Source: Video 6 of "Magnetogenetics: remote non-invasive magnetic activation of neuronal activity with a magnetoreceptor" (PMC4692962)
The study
The authors express a pigeon iron-sulfur cluster assembly protein, Isca1 (which they call MAR), in cultured cells, neurons and Caenorhabditis elegans, and test whether an external magnetic field changes the activity of cells or animals carrying it.

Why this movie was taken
It tests the protein in a living animal. The worm should be a transgenic zdEx12 animal, with MAR under the myo-3 promoter (muscle cells), on a bacteria-seeded NGM agar plate. A myo-3 GFP marker was co-injected, but the movie is grey-scale bright field, so no fluorescence is shown. Single panel, one worm. An external magnetic field is applied during the recording; no label in the two frames seen marks when. No clock or scale bar is visible in them; real time per frame and scale are not stated.

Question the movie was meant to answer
Does the worm's body shape, length or movement change at any point during the recording, and if so, how and when?

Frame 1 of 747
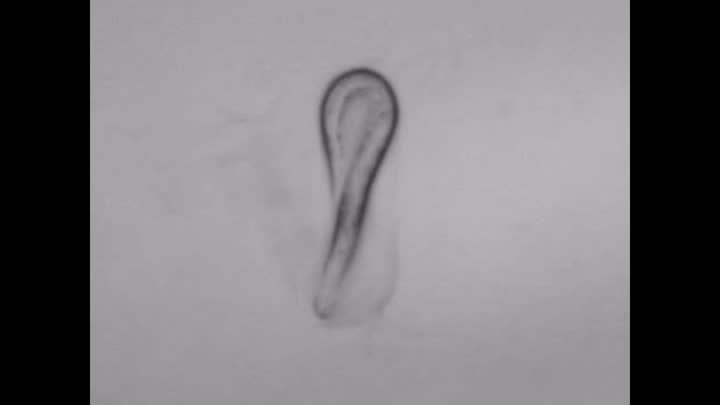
This single *C. elegans* is moved by body-wall muscle, 95 cells in four lengthwise strips beneath the cuticle. Known physiology: acetylcholine from motor neurons excites muscle on one side, while GABA relaxes the opposite side. Calcium entering the muscle drives shortening, and the pressurised body bends against its elastic cuticle. Alternating dorsal and ventral contraction sends crawling waves along the worm. If this is the zdEx12 strain, the myo-3 promoter puts MAR in these cells, and in other non-pharyngeal muscles, so the test asks whether a magnetic field can engage muscle directly. Contraction all around the body should shorten it, whereas one-sided contraction should bend it. Other worms' work shows that spontaneous turns also produce deep bends, so posture alone cannot reveal a field effect.

Now the worm is folded into a tight hairpin, with muscle on the inside of the bend presumably shortened and the outside stretched. Its two limbs converge and appear to overlap below the loop, leaving one rounded end visible, perhaps the head. This resembles an omega-type turn, but a single frame cannot separate a passing turn from a held coil. The field's status is unknown, and overlap prevents a reliable length baseline.

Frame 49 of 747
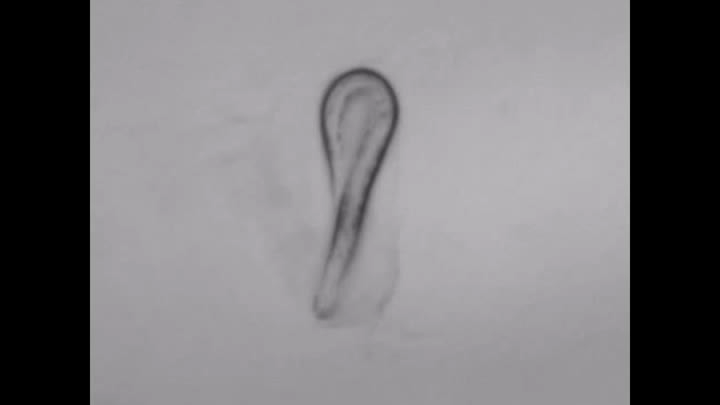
The worm stays still, keeping the same hairpin through frame 49, with no bending wave travelling along its body and no slide of one limb past the other. In a spontaneous omega turn the head normally sweeps along the body and the bend moves backward, so this stillness weakens my earlier comparison with an omega-type turn in progress. A paused or held posture fits better, although the unknown frame rate means the interval could be very brief.

Holding the shape does not prove that muscle is strongly contracted. Steady motor-neuron drive could keep the inner side of the bend shortened, but a quiet worm can also stay bent because the water film presses it to the agar and resists sliding. Neither the visible limb nor the loop shortens or thickens, so there is no sign of a new body-wide contraction. With the field's timing unmarked, this posture serves only as a reference for later change.

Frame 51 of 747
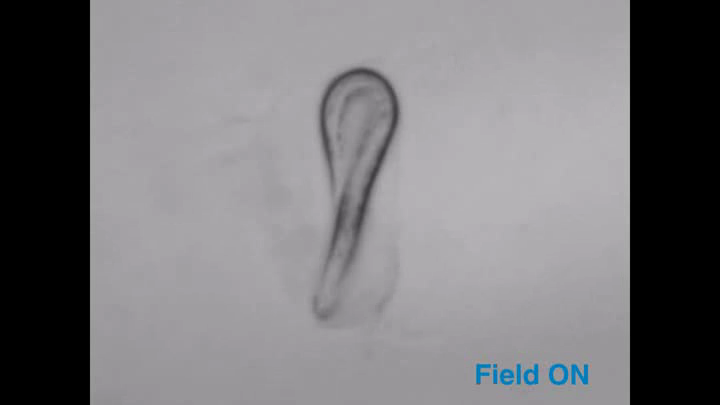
The worm's muscles show no visible response as the magnetic field is marked on: the animal keeps the same hairpin, with no twitch, shortening, uncoiling or travelling bend. The "Field ON" label first appears between frames 49 and 51, so the field's timing is now marked, and the still posture in the earlier frames I compared becomes a provisional field-off baseline.

This does not yet count against an effect. In other worms, light-gated channels in body-wall muscle typically shorten the body within a fraction of a second, because calcium must first rise and then the filaments must pull; two frames may be too brief even for that. If MAR acts on muscle at all, the route from field to calcium is unknown and could be slower. An already folded body could also hide a small contraction. Because the worm was quiet beforehand, a later movement would stand out, but spontaneous waking or vibration or heat from the magnet could also cause it.

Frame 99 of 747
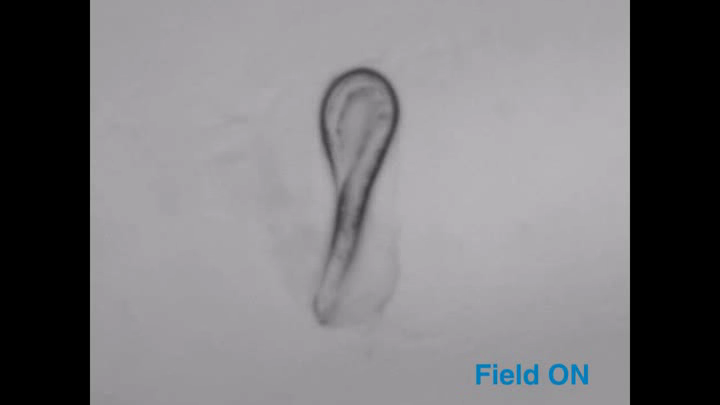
The worm stays folded and nearly still for most of the marked period, then starts a local movement on its hidden side at the very end. From about frame 97 to 99, the partly hidden limb moves inward where it passes under the free limb, so the two meet closer to the loop. The visible end shifts much less, reaching outward by under 1% of the folded animal's length.

Because the loop barely changes, this is local rather than a body-wide contraction. Muscle in the hidden limb may be shortening and drawing it toward the loop, or the limb may be sliding or bending sideways; overlap hides its end, so I can't separate these. If the rounded visible end is the head, the hidden limb carries the tail, and the movement starts in posterior body.

The movement begins some 46 frames after the label appears. That delay doesn't distinguish a slow MAR-dependent response from an event the worm would have made anyway, and a contraction of all the MAR-carrying muscle would not start in one limb.

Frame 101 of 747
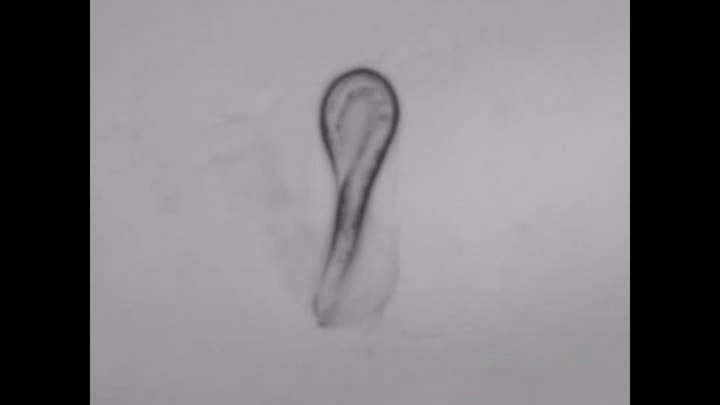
The worm continues the small movement of its hidden limb as the "Field ON" label disappears between frames 99 and 101. That limb slides a little farther inward and the crossing shifts slightly more toward the loop, while the loop's outer bend and the visible end stay essentially in place. The movement was already under way while the label was present, so the label's disappearance did not start it, and nothing suggests a sudden body-wide contraction or relaxation.

The missing label has two readings: the field may have been switched off, or the label may only have announced its onset while the field stayed on. I therefore can't treat the coming frames as field-off. Even if the field did end here, two frames may be too few to show relaxation, because muscle must first clear its calcium and the water film could hold the bent body in place.

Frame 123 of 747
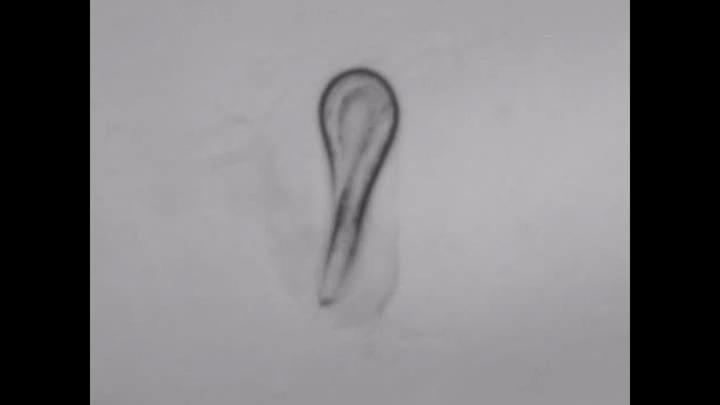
The worm runs through an ordered sequence that begins in its hidden limb and ends in its visible one. The hidden limb finishes drawing inward by about frame 105. From about 111 to 119 the loop then broadens on that limb's side and the crossing moves back away from it. Only after this, from about 119, does the visible end pull back toward the loop, losing about 8% of the folded animal's reach by frame 123 as the limb straightens.

If the rounded end is the head, this resembles the defecation motor program. In other worms an intestinal clock makes posterior body-wall muscle contract on both sides, and anterior muscle contracts a few seconds later [PMC9120479]. The posterior contraction relaxes unevenly, leaving a posterior bend [PMC4657007], which could explain the broadening loop. The hidden tail prevents any view of expulsion, so this is an inference. Sliding around the fold or lifting the tip could also shorten the reach.

The sequence began before the label disappeared. If it is defecation it should recur at the worm's own regular interval, whatever the label does; a slow MAR response should keep a fixed delay from onset.

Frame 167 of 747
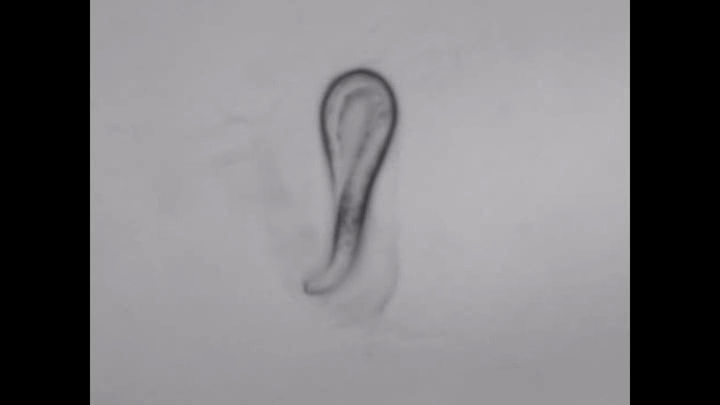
The worm finishes pulling in its visible end and then bends it sharply to one side, while the rest of the body holds the hairpin. Retreat continues after frame 123, bringing the total loss to about a tenth of the folded animal's reach by the early 130s. The end becomes faint near frame 130, so it may have lifted from the agar, as I suggested for the earlier pull-back. The loop and crossing return to their resting shape by about 140. From about frame 145 the end curls progressively into a hook by frame 167, apparently toward the same side as the inside of the main loop.

This is local, one-sided bending: muscle on the hook's inner side has probably shortened while the opposite side lengthened or relaxed. The blunt end favours a head over a tapering hermaphrodite tail. In other worms, nerve-ring motor neurons bend the head independently of the body, so this could be ordinary searching or the start of escape from the fold.

A uniform MAR effect on all body-wall muscle would not readily produce such an asymmetric bend, though uneven expression or existing nerve drive could bias it. "Field ON" has not reappeared, so the field's state stays unknown.

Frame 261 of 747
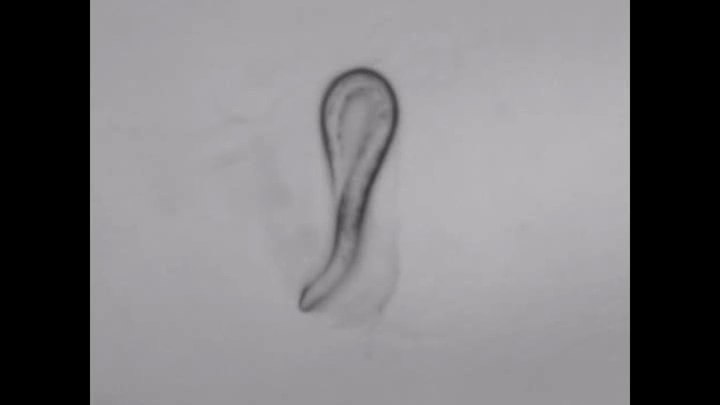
The worm partly undoes the hook at its visible end and then rests there, so the local bend was temporary and the animal has not begun to escape its fold. Most of the opening is over by frame 198, with a small further reach to about frame 230 and almost no movement afterward. The muscle on the hook's inner side has probably relaxed, letting the pressurised body and elastic cuticle spring back, though active contraction on the opposite side would look similar. The end regains reach away from the loop, the opposite of body-wide shortening, while the main fold stays put.

The end now looks narrower and sharper in outline, perhaps because it has settled back onto the agar. This weakens my use of bluntness to call it the head, and its long stillness also fits poorly with continuous head searching.

"Field ON" has not reappeared, so this relaxation cannot be tied to the field ending.

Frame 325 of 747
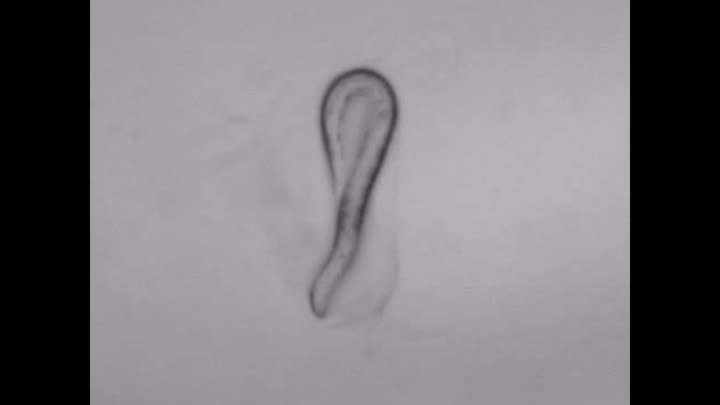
The worm now bends its visible end back the other way while the rest of the fold holds. The end is almost still to about frame 272. It then swings mainly between frames 282 and 314, and has nearly settled by frame 325. The bend nearer the crossing remains, so this limb now forms a shallow S with the tip turned opposite to its earlier hook.

Simple elastic recoil should only straighten the tip, so this reversal favours contraction of muscle on the side opposite the hook, with the former inner side relaxing. Such alternation suits slow, intermittent head bending driven by motor neurons. The end also looks blunt again, so its narrower outline was probably a matter of tilt, and a head is plausible once more, though unproven.

The limb reaches slightly farther from the loop, and neither it nor the loop visibly shortens. That argues against body-wide contraction at this moment, but with no new field label it can't test MAR.

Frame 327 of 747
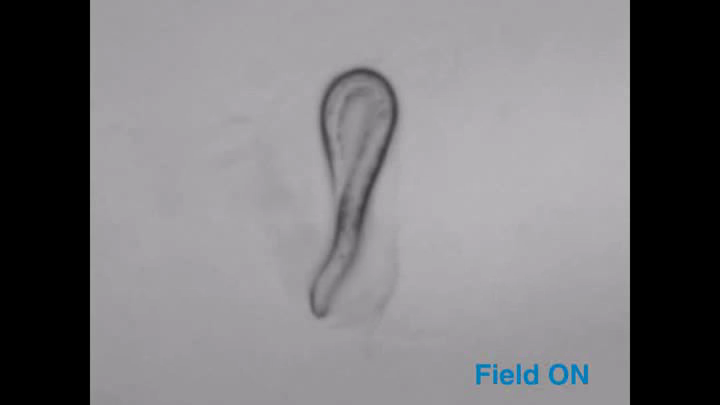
The worm's muscles show no visible response as "Field ON" returns between frames 325 and 327. The main fold, the shallow S of the free limb and the tip all hold the shape reached before the label, with no shortening, twitch or new bend. As at the first onset, two frames may be too brief for calcium to rise and muscle to shorten.

A second onset implies that the field was probably switched off at some point after the first, so at least part of the earlier hooking, relaxation and reversed bending probably happened without it. When it went off is still unmarked. If those bends came in a field-off period, the worm makes them spontaneously, probably through motor-neuron drive.

That makes this baseline less quiet than the first, because the tip was swinging until shortly before the label. Another tip bend would therefore say little about MAR. A repeat of the tail-first sequence would also need care: this onset comes 276 frames after the first, so a field-locked event should recur after the same gap, while a body clock need not.

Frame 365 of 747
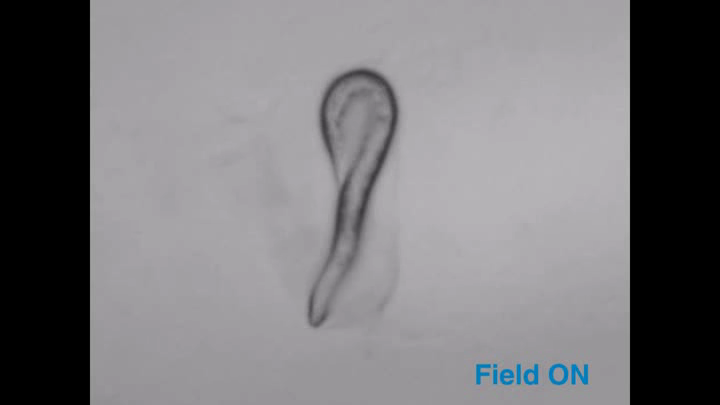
The worm slightly extends its free limb while the field is marked on, and late in the interval its hidden limb again starts to draw in. The tip moves little to about frame 350, then reaches outward, gaining about 3% of the folded animal's reach by 365. The shallow S opens a little, so the muscle that made the reversed tip bend has probably begun to relax, letting elastic cuticle and internal pressure straighten the limb. Between about 359 and 363 the hidden limb slides inward beneath the free limb and the crossing shifts toward the loop, whose outer bend stays put.

This closely repeats the movement that began at about frame 97, which started the earlier tail-first sequence. The repeat comes about 260 frames after the first, whereas the two label onsets are 276 frames apart. The delay from onset has therefore shortened from about 46 frames to about 32, which fits the worm's own rhythm better than a response locked to the field. Prompt contraction of all the MAR-carrying muscle looks unlikely; a weak or indirect effect remains possible.

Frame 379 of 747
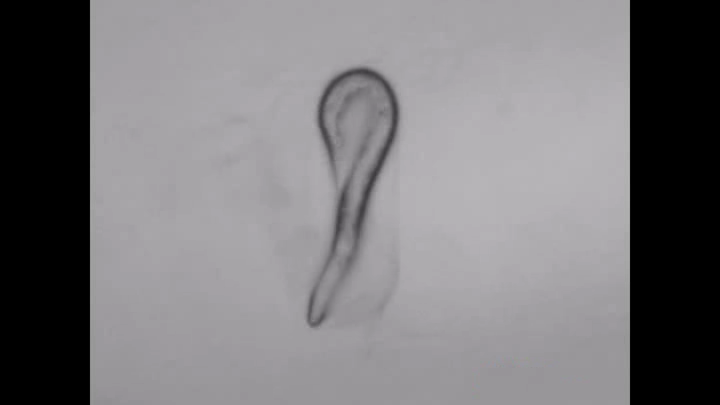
The worm's main fold loosens slightly on the side of the hidden limb, while the free limb keeps its shallow S and its tip stays almost in place. The loop begins to broaden there by about frame 371 to 373 and is widest near 379, as the crossing moves back away from it. Neither the visible limb nor the loop clearly shortens or thickens.

This is the second step of the earlier sequence, again coming some 12 to 20 frames after the hidden limb began to draw in. It fits posterior muscle relaxing more on one side than the other, as happens after the posterior contraction of the defecation motor program in other worms [PMC4657007], although the hidden limb could simply be sliding sideways.

"Field ON" disappears between frames 375 and 377, after the same number of frames as the first time. That fits a timed field pulse, but also a fixed-length onset caption, so the field's state remains uncertain. The loosening started before this change, whereas the first one started about ten frames after the label had gone, so the label's end does not set its timing.

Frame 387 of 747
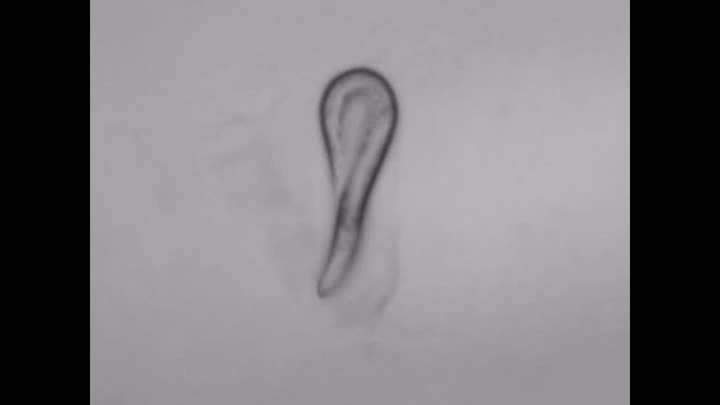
The worm now quickly pulls its free limb back toward the loop, completing the same tail-first sequence as before. The tip retreats from about frame 381, cutting the folded animal's reach by about a tenth by 387, while the shallow S straightens and the broadened side of the loop closes in again. Longitudinal muscle on both sides of the limb is probably contracting together, because one-sided contraction should mainly bend it. The tip's fainter, sharper outline suggests some lifting or backward sliding too, so not all the lost reach need be contraction.

The withdrawal follows the start of the hidden limb's movement by about 22 frames, as it did the first time, and comes about 262 frames after the first withdrawal. By contrast, its delay from the label's disappearance has shrunk from about 20 frames to about 5. So the steps keep time with one another rather than with the label. A posterior contraction followed by an anterior one fits the defecation motor program, paced by the intestine [PMC9120479], better than a field-off response. Two cycles cannot exclude that the field nudged the rhythm.

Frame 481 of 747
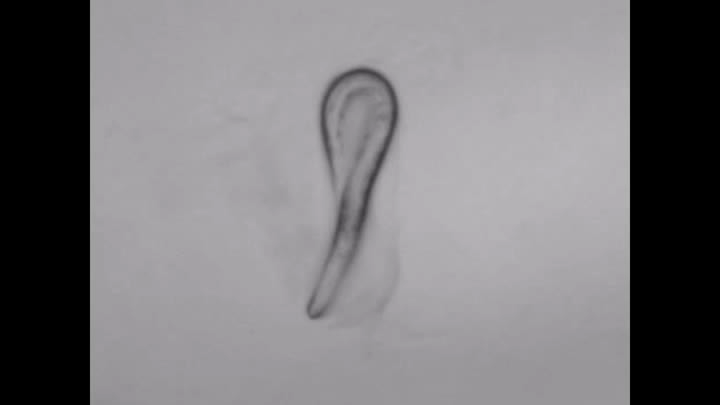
The worm gradually restores its free limb's reach, so the quick withdrawal was temporary rather than a held contraction. The limb draws in slightly more to about frame 391, stays drawn in to about 403, begins to extend by 418, lengthens mainly between 418 and 450, and then nearly holds. This recovers about three-quarters of the lost reach, much more slowly than it was lost. Such asymmetry fits longitudinal muscle contracting briefly and then relaxing as calcium is cleared, with internal pressure and the elastic cuticle restoring length. Muscle relaxation alone may not need so long, so the limb may also have slid back around the fold and then been paid out again.

The tip also fades around frames 403 to 434 and returns sharp and blunt by 450, so lifting and settling probably account for some of the change. The loop and the crossing return to their resting shape by about frame 397, well before the free limb extends, so the tail side finishes first, as it began first.

"Field ON" is not visible here, and the recovery needs no field change to explain it.

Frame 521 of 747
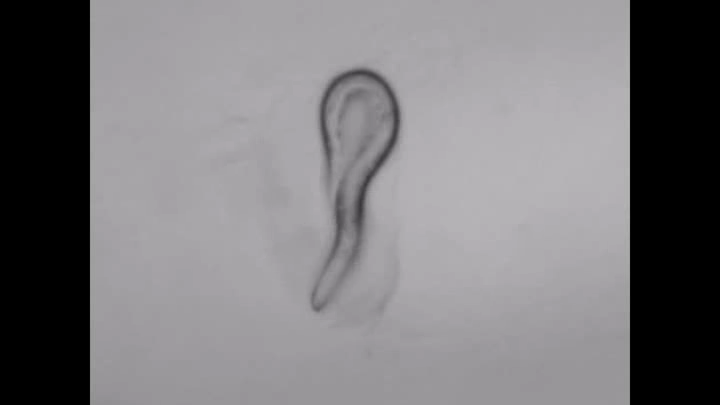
The worm abruptly bends its free limb into a deeper S after a long pause. Its posture barely changes through frame 514, then by frame 521 the limb curves one way below the loop and the opposite way nearer the tip. Muscle has probably shortened on one side at the first curve and on the other side at the second, the alternating pattern that motor neurons use for crawling. I see no wave travelling along the body, so locomotion hasn't clearly begun. The limb could also be buckling passively if hidden body is pushing or sliding through the fold.

The tip draws back only about 3% of the folded animal's reach, which the added curvature could explain without true shortening. This differs from the earlier quick withdrawal, when the S straightened. The loop also widens slightly on the free limb's side, while its outer bend stays put.

No "Field ON" label accompanies this movement, so it favours spontaneous activity, though the field's actual state remains unknown.

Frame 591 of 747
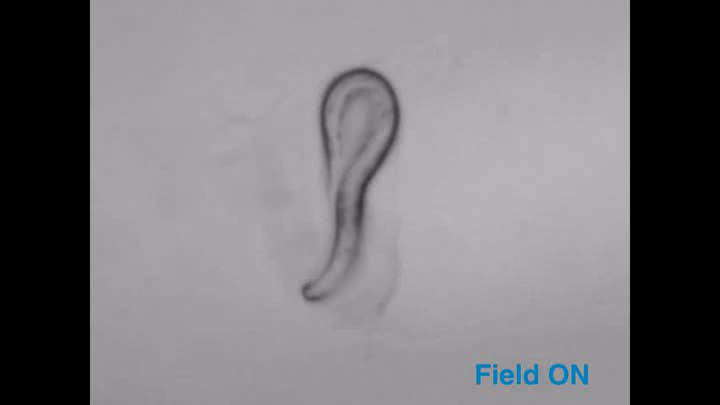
The worm hooks its tip sharply to one side before "Field ON" returns, so this onset cannot explain the bend. After frame 521 the tip reaches out slightly by about 533, then stays nearly still through 568. Between about 570 and 579 it swings into a hook, which tightens a little to 585 and then holds. The label appears only between 589 and 591, after the swing has ended.

Muscle on the hook's inner side has probably shortened while the opposite side relaxed or stretched. The hook curves in the same sense as the main loop, as the first one did, and the earlier reversed bend lay between them. This recurrence without the label favours spontaneous head-type bending driven by motor neurons, although a tail remains possible.

The loop and the limb's upper bend hold, and the tip's lost reach is explained by curling rather than whole-body shortening. This third field period therefore starts from a recently active worm, making it a poor baseline for MAR.

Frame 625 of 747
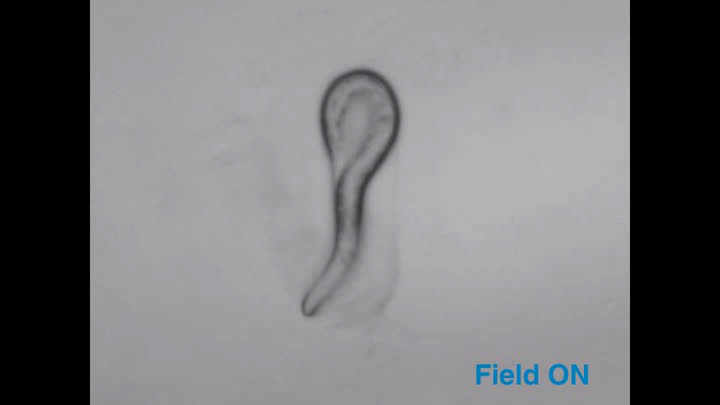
The worm gradually opens its hooked tip and extends its free limb while the field is marked on, and near the end its hidden limb draws in for a third time. The tip starts to unfold by about frame 602 and keeps swinging outward through 625, adding roughly 5% to the folded animal's reach. Muscle on the hook's inner side is probably relaxing, so internal pressure and elastic cuticle straighten the end, though contraction on the opposite side could help. The first hook also opened without the label, so uncurling needs no field.

Between about 621 and 625 the hidden limb slides inward and the crossing shifts toward the loop, whose outer bend holds. This is the same first step seen from about 97 and 359. The three starts are about 260 and 262 frames apart, while the label onsets are 276 and 264 apart. A steady interval in the body, set against a less steady one in the label, again points to an internal rhythm such as the defecation clock. The step does fall within or at the end of each marked period, so an effect of the field on the rhythm cannot be excluded without recordings without it.

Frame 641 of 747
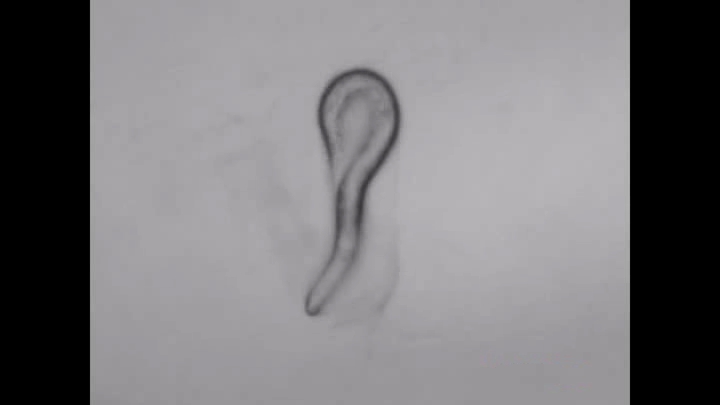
The worm again loosens its main fold on the hidden limb's side, as the third marked period ends, while its free limb almost holds its reach. The loop begins to broaden by about frame 633 and is widest near 639 to 641, and the crossing moves back away from it. The tip's outward swing stops near 637, with no clear shortening or thickening.

"Field ON" disappears between frames 639 and 641, after the same duration as before. The loosening started about eight frames earlier, so release by field-off does not explain it. The same loosening accompanied both earlier cycles, beginning about ten frames after the first label had gone and a few frames before the second ended. What stays constant is its place in the worm's own sequence, some 12 to 20 frames after the hidden limb starts to draw in. That fits posterior muscle relaxing unevenly after its contraction in the defecation motor program.

On that reading the free limb should pull in next, about 20 frames after the hidden limb moved. The label has just gone, so a withdrawal now would fit a field-off response as well; only its interval from earlier ones can help.

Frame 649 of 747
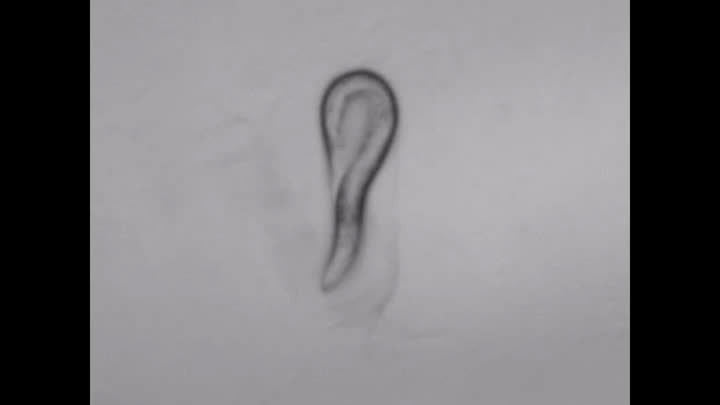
The worm quickly draws its free limb in again, cutting the folded animal's reach by about a tenth between frames 641 and 649. Retreat is already clear by 643, while the loop's outer bend holds and the shallow S straightens. As before, this suits longitudinal muscle on both sides of the limb contracting together. The middle of the limb also darkens across its width, perhaps as tissue compresses there, and the tip fades and sharpens, so lifting may again account for some of the lost reach.

This third withdrawal matches the first two in size and speed, and follows the hidden limb's movement by the same 20 to 22 frames. It comes about 260 frames after the second, which came about 262 after the first. Its delay from the label's disappearance is now at most a frame or two, down from about 20 and then about 5, so the label's end is a poor timekeeper for it. A regular posterior-then-anterior contraction is what the intestine-paced defecation motor program produces in worms without MAR [PMC9120479], so this is the likelier cause. Recordings of the same worm without pulses, and of worms lacking MAR, would be needed to show any added field effect.

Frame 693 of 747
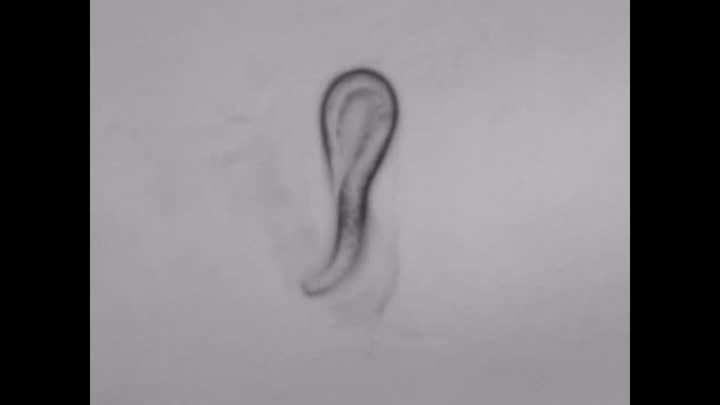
The worm turns from pulling back to bending its tip, hooking it again toward the inside of the main loop while the fold holds. The tip fades around frames 656–664, curls slightly by 671 and looks straighter at 678. It then swings sharply into the hook by 686 and reaches a little farther sideways by 693. Muscle on the hook's inner side has probably shortened while the opposite side relaxed or stretched. The small curl and reversal beforehand resemble searching bends driven by head motor neurons, and the blunt end again suits a head.

The limb's straight reach stays low, but it seems to regain some length along its curve, so the withdrawal is probably already easing. The dark mid-limb band persists until about 686 and then softens; the hidden limb lying beneath could explain it, which weakens my tissue-compression reading.

"Field ON" is not visible. A hook also followed the first withdrawal, but not the second, and another came without one, so this bend adds little evidence for MAR.

